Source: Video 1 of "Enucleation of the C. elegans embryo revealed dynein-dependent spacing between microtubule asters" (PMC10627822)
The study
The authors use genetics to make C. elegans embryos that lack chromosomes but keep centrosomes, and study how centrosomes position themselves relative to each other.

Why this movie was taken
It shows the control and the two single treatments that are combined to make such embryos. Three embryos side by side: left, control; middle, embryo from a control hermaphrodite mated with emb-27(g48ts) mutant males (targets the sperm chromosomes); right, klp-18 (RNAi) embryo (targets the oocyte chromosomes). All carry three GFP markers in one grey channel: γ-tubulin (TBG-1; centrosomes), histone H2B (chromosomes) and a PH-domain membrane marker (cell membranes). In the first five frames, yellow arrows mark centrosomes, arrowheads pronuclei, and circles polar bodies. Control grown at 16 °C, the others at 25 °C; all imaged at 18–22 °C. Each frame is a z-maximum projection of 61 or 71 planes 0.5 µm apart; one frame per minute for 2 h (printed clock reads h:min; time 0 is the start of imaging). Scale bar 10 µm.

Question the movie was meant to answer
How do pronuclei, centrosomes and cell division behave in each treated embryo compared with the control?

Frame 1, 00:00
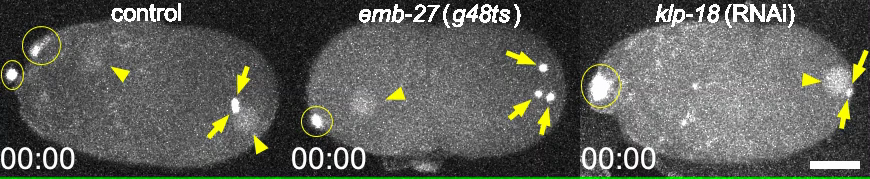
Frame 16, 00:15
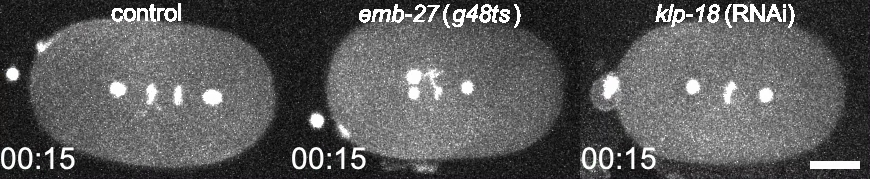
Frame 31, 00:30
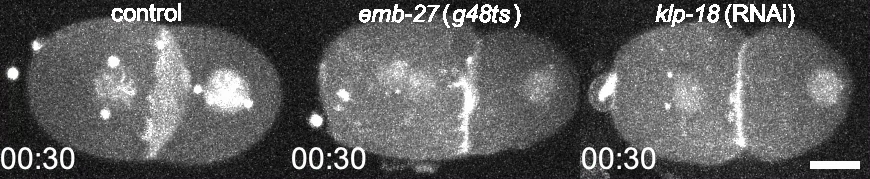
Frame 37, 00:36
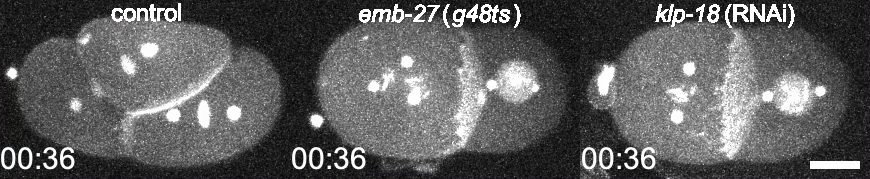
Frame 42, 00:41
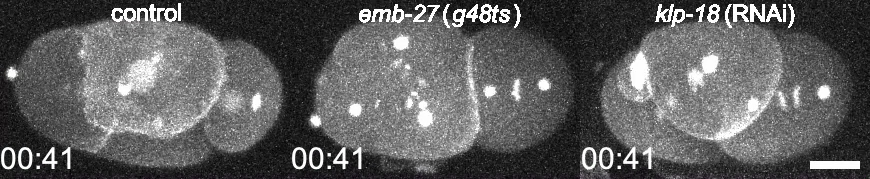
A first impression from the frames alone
The paternal-only spindle lengthens while its chromosomes still look like one plate. Seen: control poles are about 13 µm apart with a single plate at 00:13, and two sets are already distinct at about 19 µm (00:15). In klp-18 the poles are about 18 µm apart at 00:17 with the chromatin still a single plate, and sets separate only around 00:18. Inference: half the chromosomes and kinetochore attachments may resist cortical pulling less, letting the spindle stretch before anaphase. Alternatively, early anaphase is unresolved. The later klp-18 AB spindles also look long with single plates at 00:58.

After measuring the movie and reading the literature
A one-genome spindle stretches before its chromosomes part
In one worm embryo carrying only the father's chromosomes, the first division spindle stretched to about 18 µm with its chromosomes still in one tight plate, while the one control's plate was last seen at 14.4 µm; why is untested.

When a cell divides, outside forces pull the two spindle poles apart while the chromosomes, held from both sides, resist. Does a zygote with only the father's chromosomes resist less? These movies cannot test that: they hold one klp-18 zygote and one control, grown at different temperatures, with no klp-18 embryo that kept both chromosome sets and no force perturbation. The one repeat available, the next division, went against a general rule.

What is seen holds in 1 of 1 klp-18 zygotes. The poles move from 14.7 to 16.9 to 17.9 µm over three frames while the chromatin stays one plate; a minute later two sets lie 7.2 µm apart with poles at 20.6 µm. The control holds a plate at 13.2 and 14.4 µm, then has sets 5.4 µm apart at 19.0 µm. The long plate is not hidden anaphase: it stays 2.0-2.2 µm thick, and splitting it artificially by 0.4 µm would give 2.5 µm. Threshold, embryo size and repeated frames do not explain it. The control's minute between 14.4 and 19.0 µm is unseen.

Pole-to-chromatin distance in klp-18 grows from 7.3 to about 9 µm, then drops to 6.6-6.9 µm within a minute; in the control it stays at 6.4-7.3 µm. This looks like stretch and release, but only positions were measured.

The cause is open. KLP-18 itself opposes poleward chromosome movement in zygote anaphase (PMC12621997), which could explain the recoil. The emb-27 zygote has maternal chromosomes only and was not depleted of KLP-18; its posterior half-spindle also stretches, from 6.5 to 8.5 µm, but recoils only to 7.7 µm, has three poles, and shares the 25 °C history. Against a ploidy rule, P1 stretches in 0 of 2 one-set embryos: klp-18 P1 matches control at about 12 µm, and emb-27 P1 has its plate at 10.9 µm. The AB-lineage spindles are ambiguous.

The source paper does not report this in the passages and figures read: Fig 1C has no first-mitosis panel and Fig S5 is simulation. That kinetochore coupling helps set zygote spindle length is known, and a recalled paper on spindle size and ploidy could not be opened. What is left is an unreplicated, zygote-only case of a known balance.

A decisive test would image bipolar emb-27-sired zygotes, klp-18 RNAi zygotes that stay diploid and controls at one temperature every 5-10 s, with and without gpr-1/2 RNAi.

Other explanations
1. Anaphase late relative to pole elongation, through a delay or the 25 °C history (about 25%). For: poles lengthen over about 3 min before separation; alignment looks slow (14 min); both stretched zygotes were grown at 25 °C and control at 16 °C. Against: P1 in the same embryos is normal. Not separable from the best explanation at 1 min cadence.

2. Direct effect of KLP-18 loss on the mitotic spindle (about 20%). For: PMC12621997 reports that KLP-18 opposes anaphase-A-like poleward movement, and that its depletion may alter pulling forces or central spindle integrity; this fits the large recoil and the shorter later pole-to-chromatin distance (5.9-6.0 versus about 7 µm). Against: it does not by itself predict metaphase stretch; emb-27 stretches with KLP-18 present.

3. Embryo-to-embryo variation or control sampling (about 13%). For: one embryo each, and the control's 14.4-19 µm minute unseen. Against: control pole-to-chromatin distance stays 6.4-7.3 µm.

4. Unresolved early anaphase (under 3% at 17 min, essentially excluded at 16 min): thickness constant, splitting test sensitive to about 0.3-0.4 µm.

5. Control foreshortened in z (under 3%): making 14.4 really 18 needs about 37° tilt, which would thicken the roughly 6 µm plate to about 3.5 µm; measured 2.0 µm (inference).

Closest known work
Nearest paper opened: PMC12621997 (passages), C. elegans zygote anaphase A driven by KLP-7, opposed by KLP-18 and modulated by spindle tension. Same: klp-18 depletion increases pole-to-chromosome shortening. Left as new: stretch of the plate-stage spindle before separation, in 1 klp-18 zygote; the passages read do not discuss ploidy or that stretch.

- PMC13148335 (opened, passages): kinetochore-microtubule coupling sets zygote spindle length; collapse after TPXL-1 loss is suppressed by preventing outer kinetochore assembly. Same principle; not chromosome number.
- PMC7511230 (abstract only): cortical pulling balance explains first-spindle length and dynamics.
- PMC8956289 (abstract only): cortical pulling and nuclear envelope remodelling promote zygote spindle elongation.
- Hara & Kimura 2013 on spindle width, length and ploidy in C. elegans: recalled from memory and unread. The id tried, PMC3639052, is not in the open collection, and two searches did not return it. It may already contain haploid metaphase lengths.
- Premature pole separation without functional kinetochores in C. elegans: established knowledge, not checked here.

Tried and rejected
- First reader's 00:58 example: at 58 min the ABa/ABp plates are thick (minor axis 3.5-3.9 µm, poles about 12.1-12.3 µm), consistent with early anaphase. At 57 min they are thinner (about 3.0 µm) at 9.8-10.3 µm, versus about 7.4 µm in the last single-mass ABa control frame (52 min); a minute later control ABp has one thick mass at 10.9 µm. Only suggestive at this cadence.
- klp-18 AB at 38 min: 14.7 µm versus control 12.2 µm, but chromatin is broad (4.5 x 3.6 µm) and one minute later poles are 13.3 µm, so anaphase and tilt confuse it.
- P1: no stretch in klp-18 or emb-27.
- V10 has no usable bipolar spindles; V5 zyg-12 has displaced, multiple nuclei.
- Histone intensity as a ploidy readout: rejected, pixels saturate.

